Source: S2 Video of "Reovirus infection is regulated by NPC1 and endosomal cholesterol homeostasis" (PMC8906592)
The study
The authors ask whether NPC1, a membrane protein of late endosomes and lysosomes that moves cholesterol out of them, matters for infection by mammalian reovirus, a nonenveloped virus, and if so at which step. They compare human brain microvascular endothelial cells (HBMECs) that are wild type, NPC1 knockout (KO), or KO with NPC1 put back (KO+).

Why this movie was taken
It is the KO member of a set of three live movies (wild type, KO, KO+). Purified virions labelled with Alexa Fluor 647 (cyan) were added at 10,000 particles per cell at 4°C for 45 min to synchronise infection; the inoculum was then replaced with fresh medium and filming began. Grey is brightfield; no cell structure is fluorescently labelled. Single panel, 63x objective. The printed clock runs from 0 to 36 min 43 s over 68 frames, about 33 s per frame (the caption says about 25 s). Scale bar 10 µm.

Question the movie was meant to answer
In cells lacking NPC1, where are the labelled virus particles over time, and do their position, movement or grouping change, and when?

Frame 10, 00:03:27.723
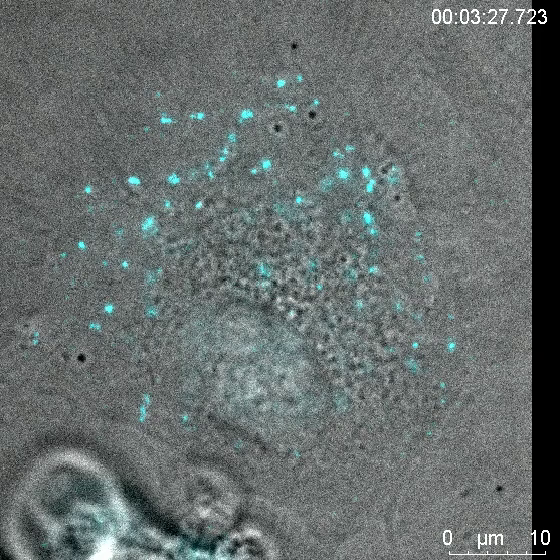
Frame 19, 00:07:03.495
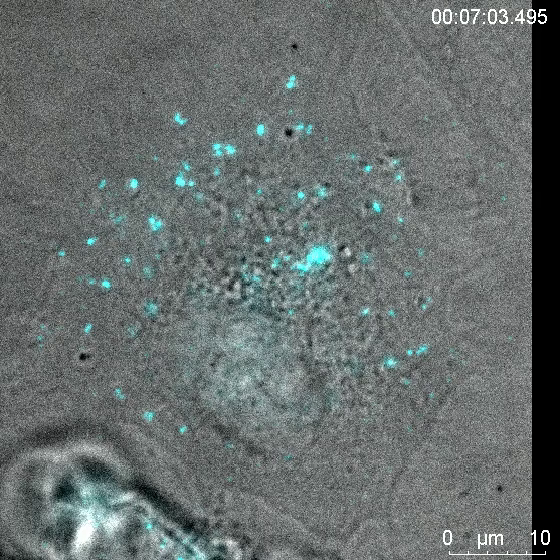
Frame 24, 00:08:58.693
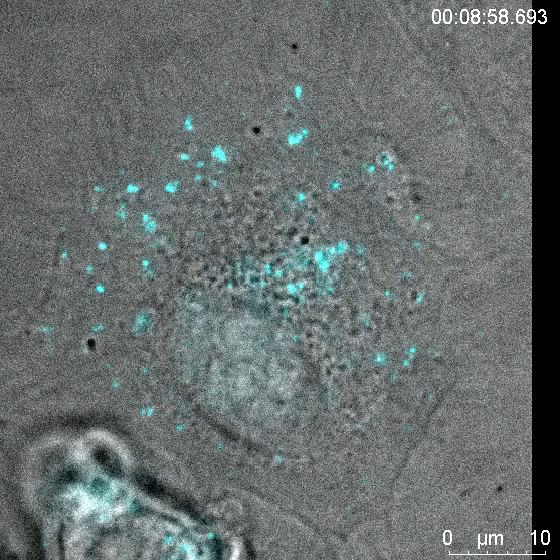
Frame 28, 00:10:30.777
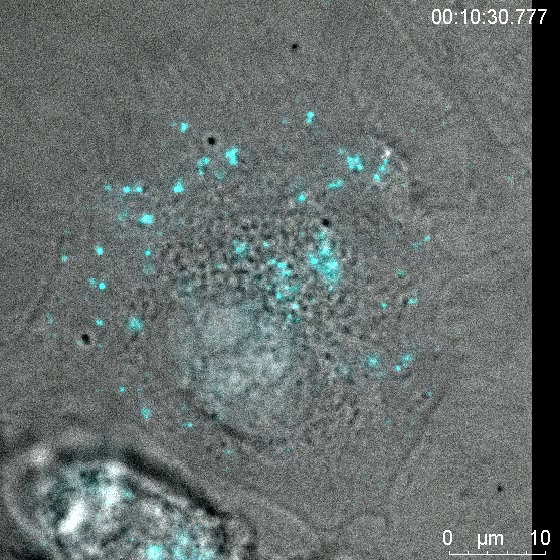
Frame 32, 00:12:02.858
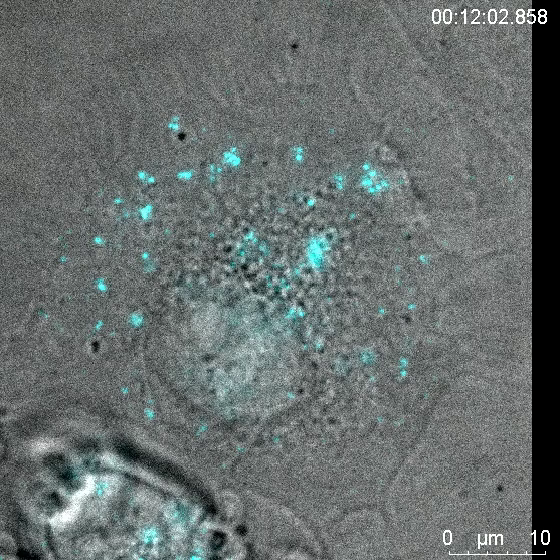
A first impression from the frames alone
Successive virion batches reuse one narrow corridor from the ruffling shoulder to the perinuclear zone. Seen: the first clump forms at the shoulder at about 2 min and moves in along an oblique line (frames 6-20). At 10-13.5 min a second group, partly arriving sideways from the front edge, strings out along nearly the same line (frames 29-35). A thin streak lies on it again at about 16 min (frames 41-42), and an arm of the accumulation occupies it at about 17-18.5 min (frames 45-48). The notes describe each event, but not the shared path. Inference: a stable microtubule bundle, or a fixed uptake site at the ruffle feeding one track, may carry much of the early delivery. NPC1 loss need not be the cause.

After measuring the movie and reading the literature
Two virus batches share one inward lane
In the one cell filmed that lacked NPC1, two groups of labelled reovirus particles gathered minutes apart at the same spot on the cell's right front edge and moved in through nearly the same few-micrometre-wide lane, while a third group came in by a separate route on the left; two batches are too few to show that the lane is preferred.

Two of the four events named (one cell) are clear batches using a shared lane, and the number is too small to show that the lane is preferred. The deciding tests, labelled microtubules and actin, drug block and more cells, cannot be run on these files. The chance test that could be run did not exclude coincidence: two random batches from the measured supply fall within 15-20 degrees of each other 16-21% of the time.

What is seen: virions collect at the right shoulder in the first minutes, and between frames 9 and 19 the cluster runs inward to the pool in front of the nucleus. Signal leaves the shoulder (50 to 18) and appears in the pool (14 to 87). Minutes later the cycle repeats. A front cluster moves about 8 µm sideways to the shoulder in frames 26-29, the front losing 21 units and the shoulder gaining 25, and the group then strings out and joins the pool by frames 34-35. Stage drift is absent and the shoulder stays in place.

What counts against the claim: the streak near frame 41 is a trickle, and the arm at frames 45-48 moves outward. The two paths differ in shape and lie 0.3-3.5 µm apart. The shoulder sector carries most inward crossings in frames 9-20 and 31-36 (1-7 crossings per ring), but a minority in frames 37-43, when a left-front group enters separately. A cruder flux table finds as much inward motion in front sectors. Automatic linking missed the sideways feed, and it is tracked by position for one batch of two. Rising whole-cell signal may inflate the pool.

Neither of the two other live movies repeats the reuse: WT shows a shrinking ring and KO+ one local clump. With one cell per genotype, nothing can be said about NPC1.

The paper reports coalescence, co-transport and perinuclear recruitment. Fig 3B catches the clump and the arm, but no passage read and no track describes the route. The nearest paper opened shows grouped reovirus moved by dynein along microtubules in neurons; a fish reovirus uses actin and then microtubules. What is left as new is one edge site sending two batches down a lane in a flat cell. Best account: gathering, then burst transport along a preferred microtubule region, with endosomes, microtubules and motors all inferred. It is a modest case of a known kind.

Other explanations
(a) Geometry and chance, about 0.3: patchy supply and shared end points make paths coincide. For: chance figures of 16-21%, different path shapes, left group using its own sector. Against: a front cluster went about 8 µm sideways to the shoulder before going inward (1 clear case).
(b) Cell-edge retraction carrying surface virions, about 0.08. For: the front belt moves in slowly and WT motion is largely a shrinking ring. Against: batches move about 1-3 µm per frame while the shoulder stays.
(c) Actin-driven collection and uptake at the ruffle as the whole explanation, about 0.1. For: gathering next to the ruffle. Against: the run continues about 10 µm beyond it. For the gathering step alone it cannot be told from the best account.
(d) Focus, bleaching, drift or splice artefact for the paths, about 0.02. No drift. Focus or thickness may inflate the pool: whole-cell signal rises 293 to 498 by f44, and the core gains more than the shoulder loses.

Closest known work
Nearest opened: PMC7065821 (passages), reovirus in neurons: dynein and microtubule transport, several virions per vesicle, particles counted per trajectory. Same: grouped inward transport of reovirus. Differs: neurites impose the track; no gathering site in a flat cell. PMC6256031 (opened, passages): fish reovirus, actin-dependent at the edge then microtubules inward; no repeated batch route in passages read. PMC8906592 (source, opened): coalescence and perinuclear recruitment. Openings only, not opened: PMC7737607, PMC4930482, PMC5923460. Left as new: only the case of two batches gathering at one edge site and sharing a lane in a flat cell. Seven searches of titles and abstracts returned no such report; full texts were not searched.

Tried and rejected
Treating the f45-48 arm as a fourth batch: rejected, it moves outward. Automatic linking with a 20 px limit did NOT find the sideways feed (front-belt crossings to the right and left about equal and near zero), because the jumps exceed the limit; the feed rests on cluster positions frame by frame and box signal. For batch 1, sideways feed is only suggested: front sector 86 to 46 while shoulder 29 to 91 in f1-12, a gain larger than the loss and not tracked. Net flux by nearest-neighbour links showed inward flux in front sectors as large as at the shoulder (898 v 669 in f1-20; 917 v 756 in f20-36), against exclusivity; it mixes outer-belt drift and sideways motion with delivery. Brightfield segmentation of the organelle zone was too noisy. A third small sideways feed at f33-35 has uncertain identity.

